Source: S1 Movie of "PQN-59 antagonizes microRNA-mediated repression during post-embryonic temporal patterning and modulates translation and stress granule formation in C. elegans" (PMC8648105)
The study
The authors study PQN-59, a worm protein related to human UBAP2L, in development and in the cytoplasm. Part of the work tests the physical behaviour of its C-terminal region, which contains three "prion-like" domains rich in glutamine and asparagine.

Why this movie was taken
It is one of the photobleaching (FRAP) tests done in vitro, with no cells present. The fragment, fused to GFP (GFP-PQN-59(PrD1-3)), was made in E. coli, purified and mixed with a crowding agent; the text links this movie to 150 mg/mL Ficoll. Droplets were allowed to wet the glass coverslip at room temperature. Green is the GFP-tagged protein. The single panel shows two recently fused droplets; one half was bleached with a full-power laser and then followed by spinning-disc confocal microscopy. The red clock runs from about -9 s to about 90 s; zero is probably the bleach. No scale is given.

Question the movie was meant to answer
What happens to the green signal in the bleached and unbleached parts of the droplets over time after the bleach?

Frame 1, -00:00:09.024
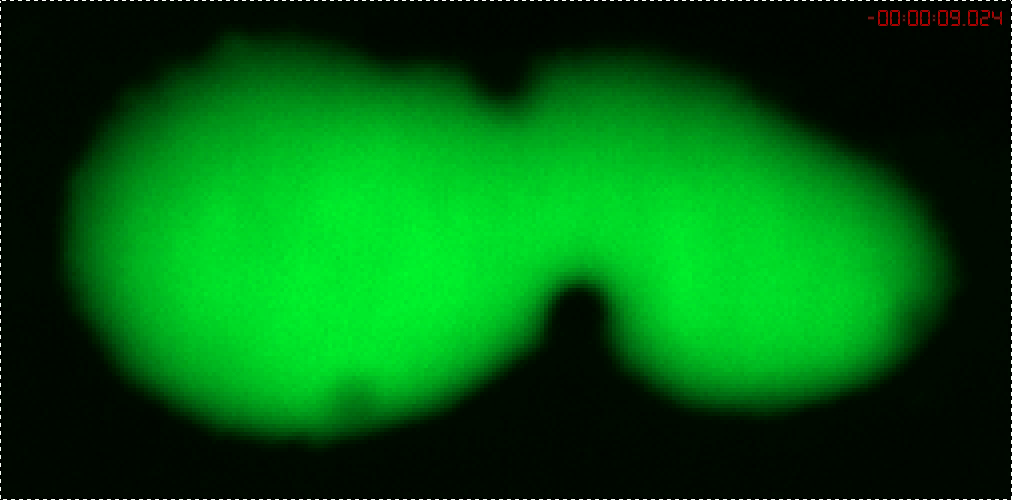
The purified C-terminal fragment of PQN-59, tagged with GFP, has separated from solution into a dense phase: GFP is concentrated inside the two joined droplets and nearly absent around them. No cell, chaperone or energy source is present, so whatever holds the phase together comes from the protein itself under Ficoll crowding. In other proteins, glutamine- and asparagine-rich prion-like domains make many weak, short-lived contacts that can give a liquid, but these contacts can also strengthen into a gel or solid.

The experiment asks which state this is. Bleaching destroys fluorescence without removing protein, so signal can return to the bleached half only if unbleached molecules move in, mainly from the other half through the neck, with a possible small supply from the dilute phase. A liquid should mix and the unbleached half should dim; a gel should keep a sharp boundary.

Nothing is bleached yet. The GFP signal runs smoothly across a broad neck with no seam, so the dense phases are joined. The clefts beside the neck show that they have not rounded into one body, through slow flow, gelling or adhesion to the glass; shape alone cannot decide. The softer signal at the margins probably reflects thinning where the droplets spread on the coverslip.

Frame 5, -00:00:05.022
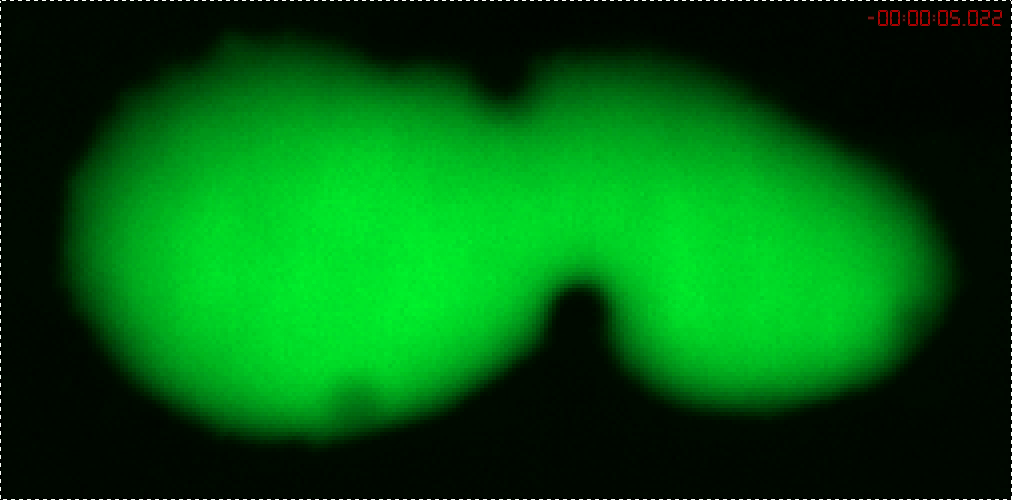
The condensed PQN-59 fragment changed little over these four seconds. GFP stays concentrated in the joined droplets, with about the same brightness in both lobes; it falls by about 2% with images taken one second apart. That loss is small but real, so the baseline is gentle rather than flat, and it holds only for this rate of imaging: faster sampling could bleach the protein more.

The outline and the clefts beside the neck hold still, so any surface-tension-driven rounding is slow compared with seconds, or is blocked by adhesion to the glass. That says little about the molecules: protein could be exchanging rapidly inside a droplet whose edge is pinned, and uniformly labelled molecules trading places leave no trace. A small dim patch near the margin of the larger lobe also stays put; it may be a pocket of dilute phase or a thin spot, and its persistence cannot separate a gel from a viscous, pinned liquid.

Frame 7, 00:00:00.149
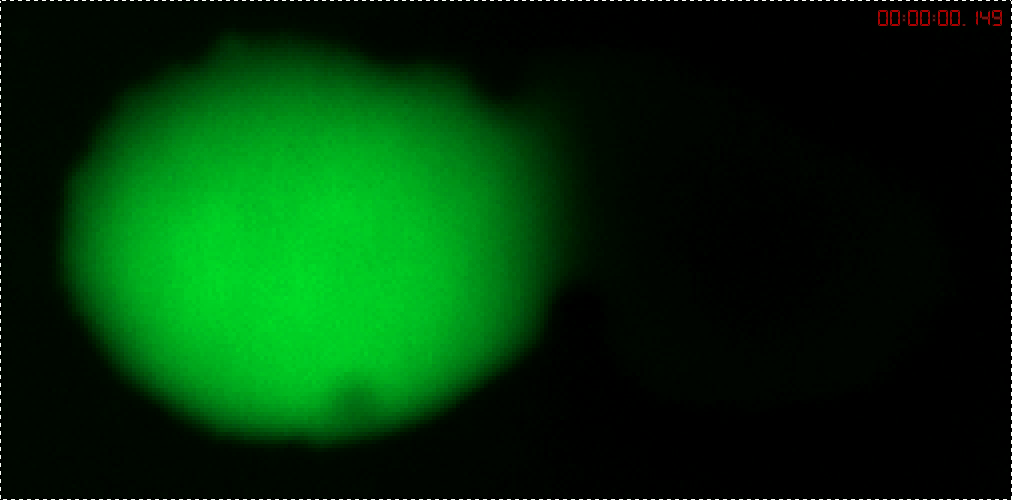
The laser has destroyed GFP fluorescence in nearly all of the smaller lobe, so the dense phase is now half visible and half dark. The protein is almost certainly still there: a very faint residual signal traces the lobe's old outline, weakest in its middle, and the clefts have not moved. The bleach therefore marked molecules without visibly melting or detaching the condensate.

The unbleached lobe keeps its shape and dim patch but has lost a little brightness, most clearly toward the neck, where signal falls off gradually. Bleached molecules may already have been trading places with bright ones during the pulse, which would suggest a mobile phase. However, stray laser light at the edge of the bleached region would produce the same slope and dimming, so this frame alone cannot show mobility. It sets the starting point: if molecules diffuse, this front should broaden into the dark lobe as the bright one dims; if they are locked, it should stay put.

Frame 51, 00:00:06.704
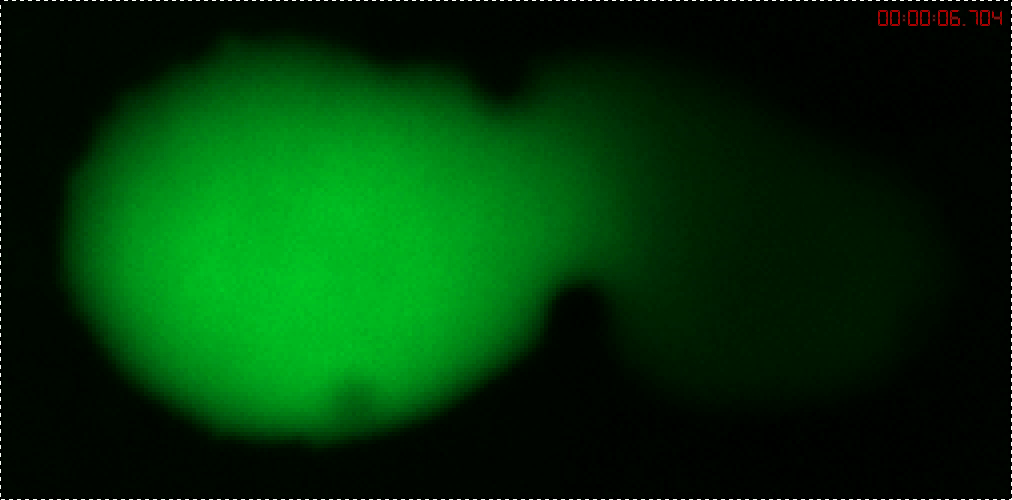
The condensed PQN-59 fragment is mobile: unbleached molecules are moving through the neck into the bleached lobe, presumably swapping places with bleached ones. GFP in the neck climbs from about a quarter to about half of its starting level, then the signal reaches into the dark lobe as an ever shallower gradient. A locked gel would have kept its boundary, and stray bleaching light cannot explain a front that keeps advancing after the pulse. The clefts and dim patch hold still, so this is probably diffusion within a pinned droplet rather than bulk flow, although the bleached lobe's far edge is still too faint to judge.

A second source is also at work. The deep part of the bleached lobe and its far end rise together, by about 4% of their starting brightness in 2 s and 10% by 6.7 s. At the earliest times that is too fast and too even for supply through the neck, and the bleached lobe gains more than the unbleached one loses. The extra signal may come from less-bleached protein at other depths, from the dilute phase, or from GFP leaving a reversible dark state, which acts over seconds (PMC4169462). The unbleached lobe dims as far as its outer margin, so imaging probably contributes to its loss.

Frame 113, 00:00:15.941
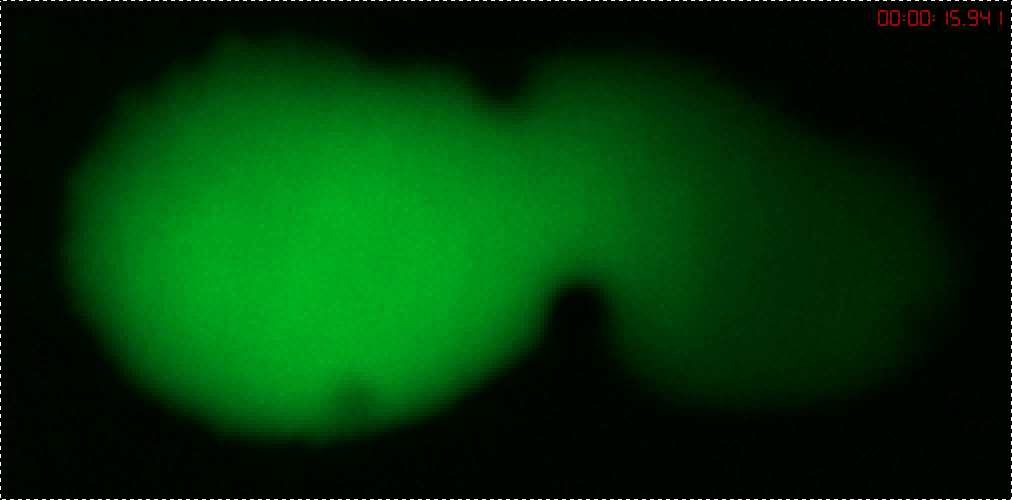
Unbleached PQN-59 fragment keeps spreading through the neck into the bleached lobe as diffusion inside one continuous dense phase would carry it. The GFP signal fans out from the neck and bends behind the lower cleft, while the slope between the lobes becomes shallower. Sliding of an intact bright mass would carry a sharp edge forward and move the neck, yet the clefts and dim patch stay fixed.

The droplet's edge is not fixed everywhere, however. The bleached lobe's far margin has begun to creep outward, and its once straight upper flank now bulges into a low shoulder. The dense phase is probably still wetting the glass there, so a little flow accompanies the diffusion.

Relative to their starting brightness, the bleached lobe's margins are slightly ahead of its middle. They were also bleached least, and one is spreading, so this neither shows nor excludes supply from the dilute phase. Together the two lobes are still no dimmer than just after the bleach, and even a little brighter, so some signal has come from outside the plane's bright half.

The unbleached lobe dims most at its outer margins, not beside the neck where exchange should draw first. Imaging loss or thinning probably adds to the exchange. The lobes remain unequal, so an immobile fraction cannot yet be judged.

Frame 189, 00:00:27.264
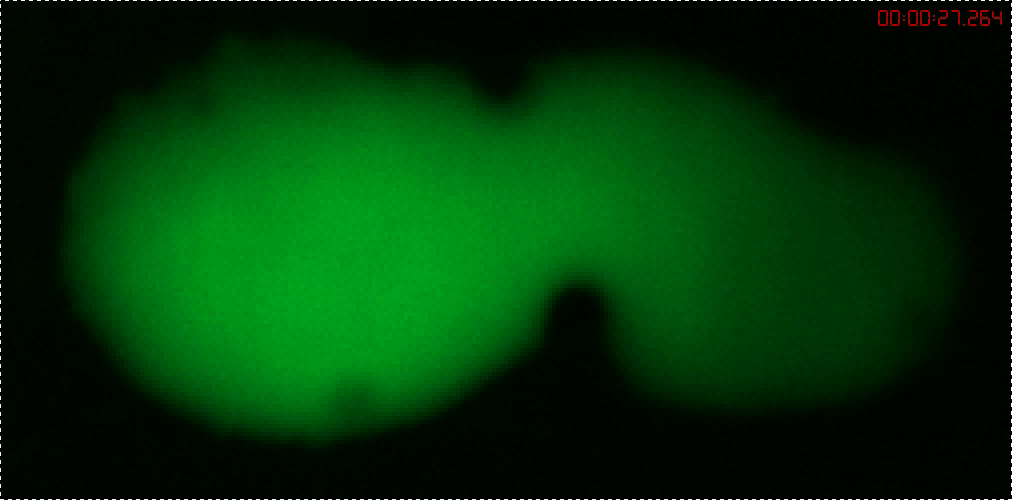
The PQN-59 fragment keeps mixing between the lobes, and no plateau has appeared. GFP signal rises further throughout the bleached lobe, including its far end, while the unbleached lobe dims, so the contrast across the neck shrinks from both sides. The boundary is now a long, shallow slope, and the change is slower than the filling of the neck in the first seconds. Diffusion predicts this: as the gradient flattens, net transfer falls even if each molecule moves as fast as before, so slowing need not mean hardening.

The dense phase is also changing shape at its margins. The bleached lobe's far edge has spread further and its shoulder now stands out clearly. The strip of glass just outside the old edge is about as bright as before the bleach, although the lobe behind it has recovered only about 30%, so protein has truly moved outward. A dim pocket has appeared just inside this advancing edge, perhaps where it flowed past a pinning point. Over the same seconds the unbleached lobe's outer upper margin fades by about a fifth, twice as fast as its core, and small dim spots show in it, as if the layer there were thinning.

The clefts remain fixed, so the droplet is pinned in some places while it slowly creeps in others.

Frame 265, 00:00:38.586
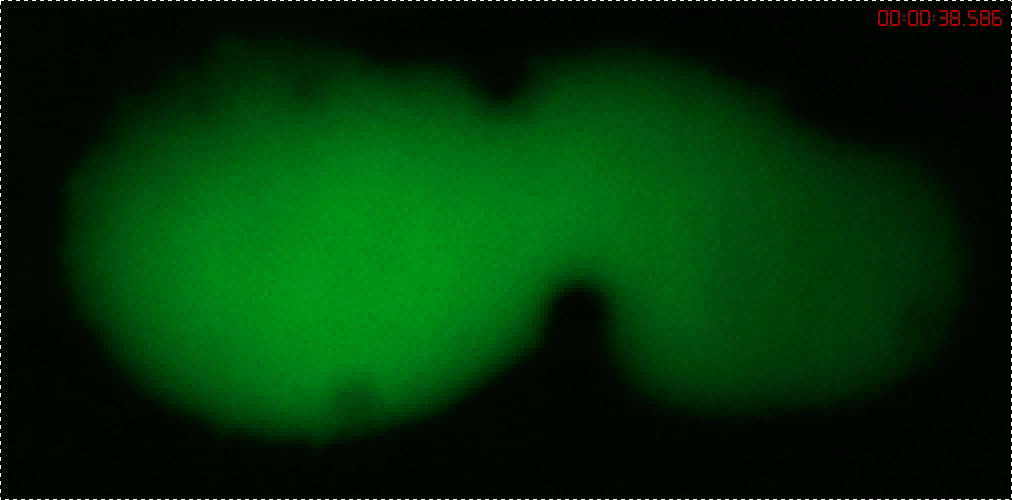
Unbleached PQN-59 fragment is still crossing into the bleached lobe, but more slowly: GFP there rises by only about 7%, mostly in the middle and far part, and the gradient flattens a little more. The label is still unevenly distributed, so mixing continues and there is no plateau to interpret.

The clearer change is loss from the unbleached lobe, which dims by about 11%, including its outer side far from the neck. Exchange alone would give the bleached lobe what the other loses, yet its gain is only about a quarter of that loss. Some GFP is therefore probably being bleached by imaging, which also hides part of the recovery.

The unbleached lobe's outer upper margin fades about twice as fast as its core, and the dim spots in it deepen. Meanwhile the bleached lobe's far edge creeps outward a little more. A simple focus drift should not thin one margin while extending the opposite one, and the pinned dim patch keeps the same contrast, so slow redistribution of the dense phase over the glass is the likelier reading. The clefts remain pinned.

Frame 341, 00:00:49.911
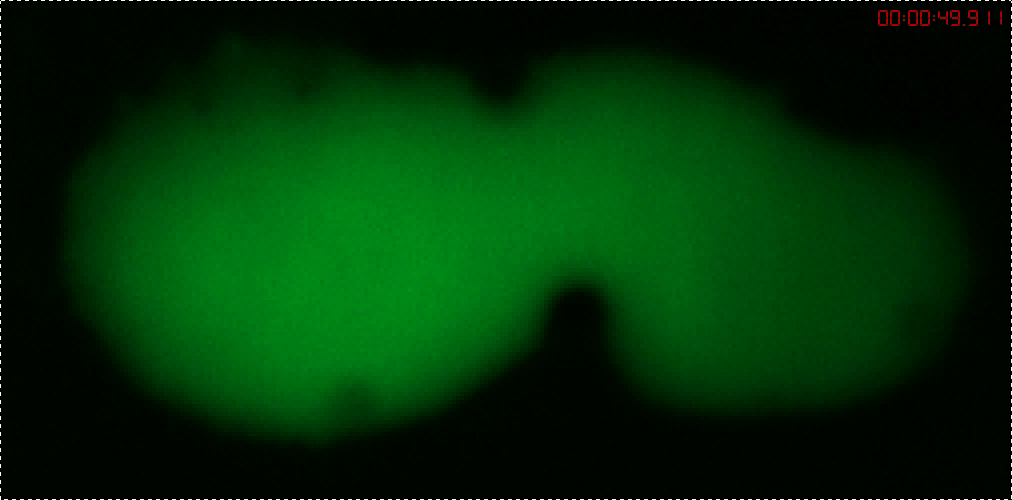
The PQN-59 fragment is still mixing between the lobes, but the net transfer is now small. The bleached lobe gains only about 4%, in its middle and toward its far end, while the unbleached lobe dims by about 8%, so the difference between them narrows mainly from the bright side.

The nearly flat signal in the bleached lobe should not be read as a finished recovery. Incoming bright molecules are probably being offset by GFP lost to imaging. If imaging bleached both lobes by the same fraction, their ratio would not change, so the shrinking ratio is compatible with continued exchange. It is not clean proof, because the unbleached lobe does not lose signal evenly: its outer margins fade somewhat more than its core, which favours local thinning on top of bleaching. A remaining slope toward the far end means mixing is incomplete, and an immobile fraction still cannot be judged.

The far edge of the bleached lobe has almost stopped advancing. The clefts stay fixed.

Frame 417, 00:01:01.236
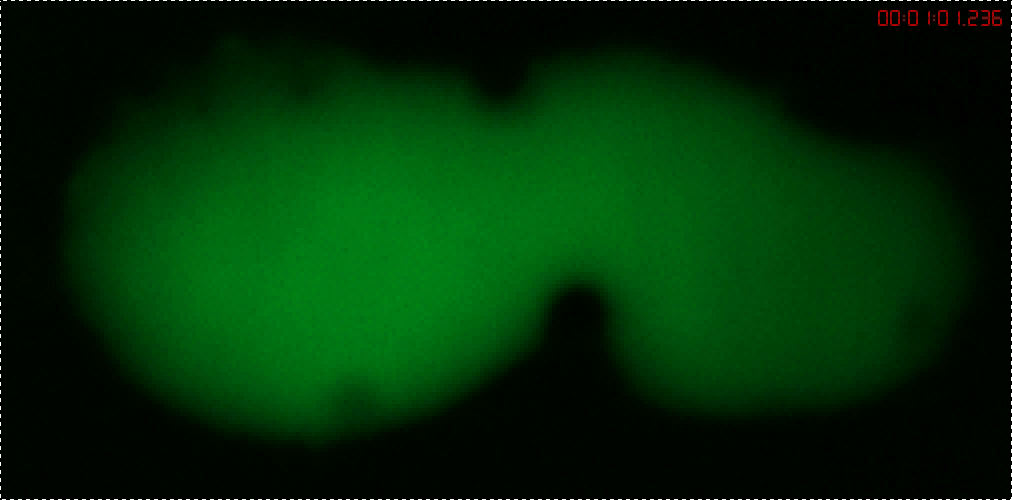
The PQN-59 fragment changed little in the bleached lobe over these 11 s: GFP there holds nearly steady, while the neck loses about 5% and the unbleached lobe about 8%. Slow net exchange probably continues, because a shallow slope still runs into the bleached lobe, but it no longer produces a clear gain there.

Where the unbleached lobe dims is informative. Exchange through the neck should draw most strongly on its neck side and leave its outer side brightest. Instead the outer side has now fallen furthest, to about 44% of its starting brightness, while the core and the neck side keep just over half. The foot of the outer flank stays in place as the slope above it becomes shallower. Much of this late loss therefore probably reflects thinning of the dense phase behind a pinned edge, or uneven imaging bleaching, rather than exchange.

The early advancing front remains the strong evidence for mobility. The steady bleached lobe is not a clean plateau, so a small immobile fraction is neither shown nor excluded. The clefts remain pinned, and the bleached lobe's far edge has essentially stopped.

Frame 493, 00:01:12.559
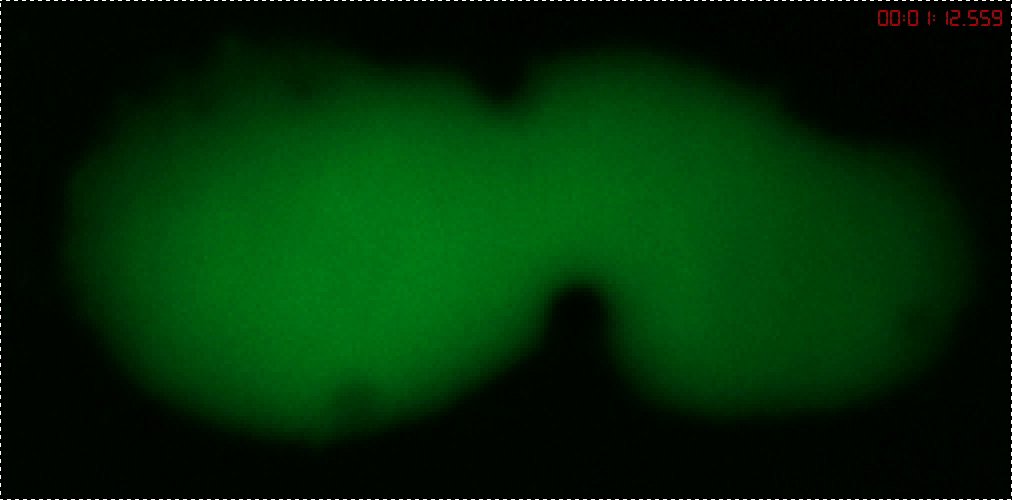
The PQN-59 fragment is close to a balance in the bleached lobe: GFP there hardly changes over these 11 s, while the unbleached lobe loses about 7% and the neck about 4%. Entry of bright molecules is probably being offset by imaging loss, although a near halt in net exchange would look similar.

Where the remaining slope lies helps separate slow transport from trapped protein. A large immobile fraction would keep a dark step near the original bleach edge, because locked molecules cannot leave it. Instead, compared with its starting brightness, GFP falls smoothly from about half in the neck to about 42% just beyond it and about 32% deep in the lobe. The low point is this deep interior: the extreme far margin looks darker, but it was already thinner and dimmer before the bleach. This favours a mostly mobile phase still mixing over a long path, since diffusion time grows roughly with distance squared. A small trapped fraction could still hide in the blurred slope.

The clefts, dim patch and far edge stay in place, so there is no further sign of spreading in this interval.

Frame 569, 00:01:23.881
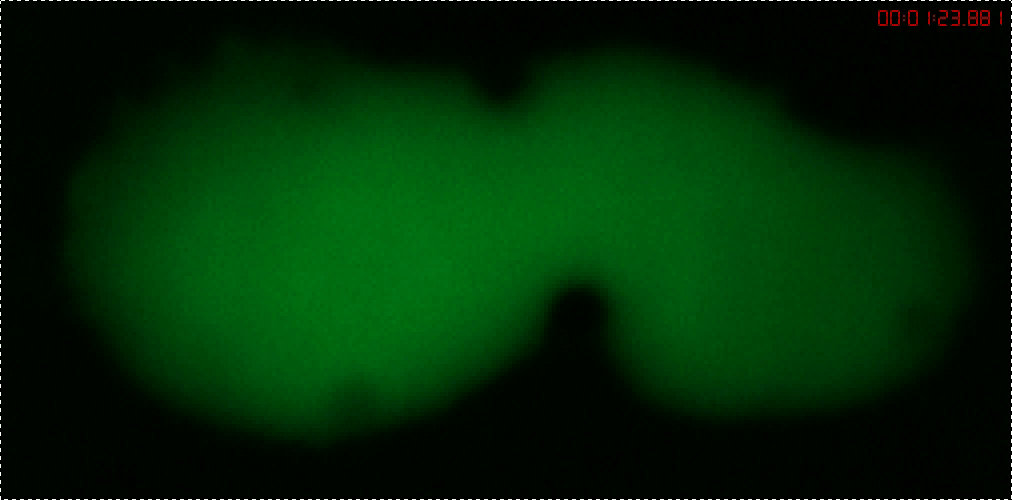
The condensed PQN-59 fragment changed little over these 11 s. GFP fades by about 7% in the unbleached lobe, about 5% in the neck and only about 2% in the bleached lobe, so the two lobes come a little closer in brightness as both sink toward a common, lowered level. Slow exchange plus imaging loss would explain this, but their shares cannot be separated without an unbleached droplet as a control.

The far end of the bleached lobe looks like the dimmest part of that lobe, with no gain. Much of that is not a scar of the bleach: before the pulse this thin end had only about 70% of the brightness of the unbleached core. Compared with their own starting levels, the bleached lobe's deep interior and far end still lag the unbleached core by roughly a quarter. Unfinished mixing is the simplest reading, but with recovery this slow, a small immobile fraction would look much the same.

The clefts stay fixed more than 80 s after the bleach, so mixing has gone far without visible rounding. That fits mobile molecules in a droplet pinned to the glass, or one that flows very slowly.

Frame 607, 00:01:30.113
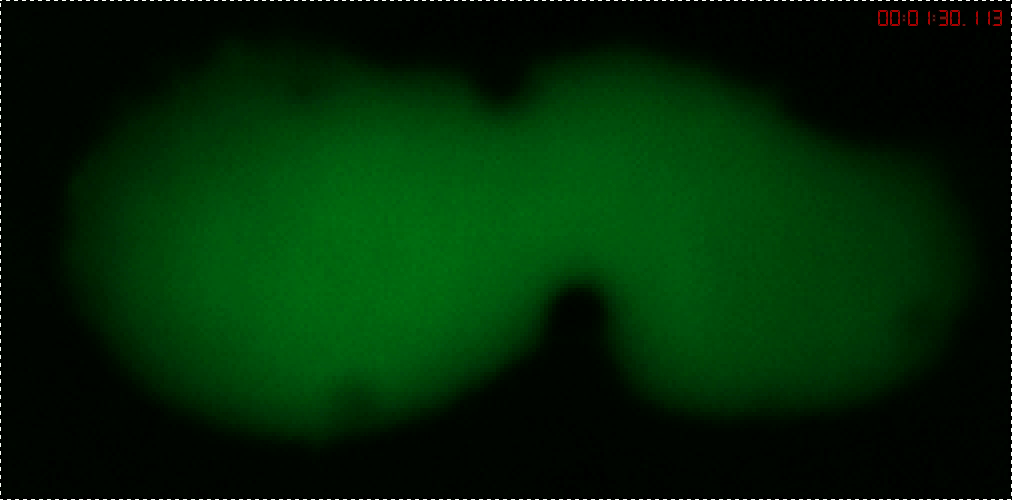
The condensed PQN-59 fragment changed only by a slight further fading of GFP over these last 6 s, about 4% in the unbleached core and 2% in the bleached lobe. The bleached lobe gains nothing. Its deep interior ends at about 31% of its starting brightness, against about 43% in the unbleached core, so the previous note's "common, lowered level" is being approached but has not been reached everywhere.

The movie therefore ends with mixing extensive but incomplete. The original bleach edge has become a smooth slope through the neck, which means that much of the protein can move within the dense phase with no cell machinery or energy source. Weak contacts that keep breaking and re-forming would explain this. A small immobile fraction remains possible.

The clefts never rounded, although the bleached lobe's far margin had earlier crept outward, so the movie shows mainly molecular mobility and only slight flow at an edge. Without a scale or a correction for imaging loss it gives no diffusion rate, and a crowded, purified fragment cannot show how full-length PQN-59 behaves in cells.

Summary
Purified GFP-PQN-59(PrD1-3) condenses under crowding into a dense phase shared by two joined droplets, with no cell machinery or energy source. Before the bleach (-9 to -5 s) both lobes were similarly bright. By 0.15 s the laser had darkened almost all of the smaller lobe, marking its molecules without visibly dispersing the condensate. By 6.7 s unbleached protein had advanced through the neck, and by 16 s it was fanning into the bleached lobe as a smooth gradient while the other lobe dimmed. This fits diffusion within a continuous dense phase, probably through weak contacts that break and re-form. The gradient flattened until about 38 s, and the bleached lobe levelled off at about 50 s while the unbleached lobe kept fading, partly through imaging loss and thinning at its outer margins. The clefts never rounded, but the bleached lobe's far edge crept outward until about 40 to 50 s, so slight flow at a margin accompanied the molecular mixing.

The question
GFP signal returns to the bleached lobe, first at the neck, while it falls in the unbleached lobe. The 0.15, 6.7 and 16 s frames show the advancing front, and 38 to 90 s show the two lobes converging. At the end the deep interior of the bleached lobe has about 31% of its starting brightness, and the unbleached core about 43%. The movie answers clearly that signal redistributes and that much of the protein is mobile. In other condensates, a gain in the bleached half with a clear loss from the other half marks mixing inside one liquid phase (PMC9758202); here imaging loss adds to the dimming, so its size cannot be read directly. The two lobes together had about 54% of their starting signal just after the bleach and about 40% at the end, so fluorescence was also lost. A small immobile fraction or a diffusion rate cannot be determined without an unbleached control and a scale.

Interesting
1. The protein mixes while the clefts stay fixed for 90 s. Adhesion to glass or high viscosity could block rounding of a mobile phase. I am confident of the observation, but not of the cause. Comparing fusion on passivated and untreated glass would test it.

2. The condensate spreads at one end while it fades at the other. Up to about 40 to 50 s the bleached lobe's far edge advances by about 7% of that lobe's length and forms a shoulder, and the strip outside the old edge ends brighter than before the bleach. In the same period the unbleached lobe's outer upper margin fades faster than its core. Slow wetting that draws protein toward the far end would explain both. I am confident of the spreading, and moderately confident that it is not focus drift, because the two ends change in opposite ways and the pinned dim patch keeps its contrast. Z-stacks with a second, unbleached label would test it.

3. In the first seconds the deep bleached lobe brightens evenly, by about 4% of its starting level in 2 s, before the front arrives, and total signal rises slightly until about 16 s. Supply through the neck cannot explain this. GFP leaving a dark state, protein from other depths, or the dilute phase could. I am confident of the rise, but not of its source. Bleaching a whole isolated droplet, and a chemically fixed one, would separate them.

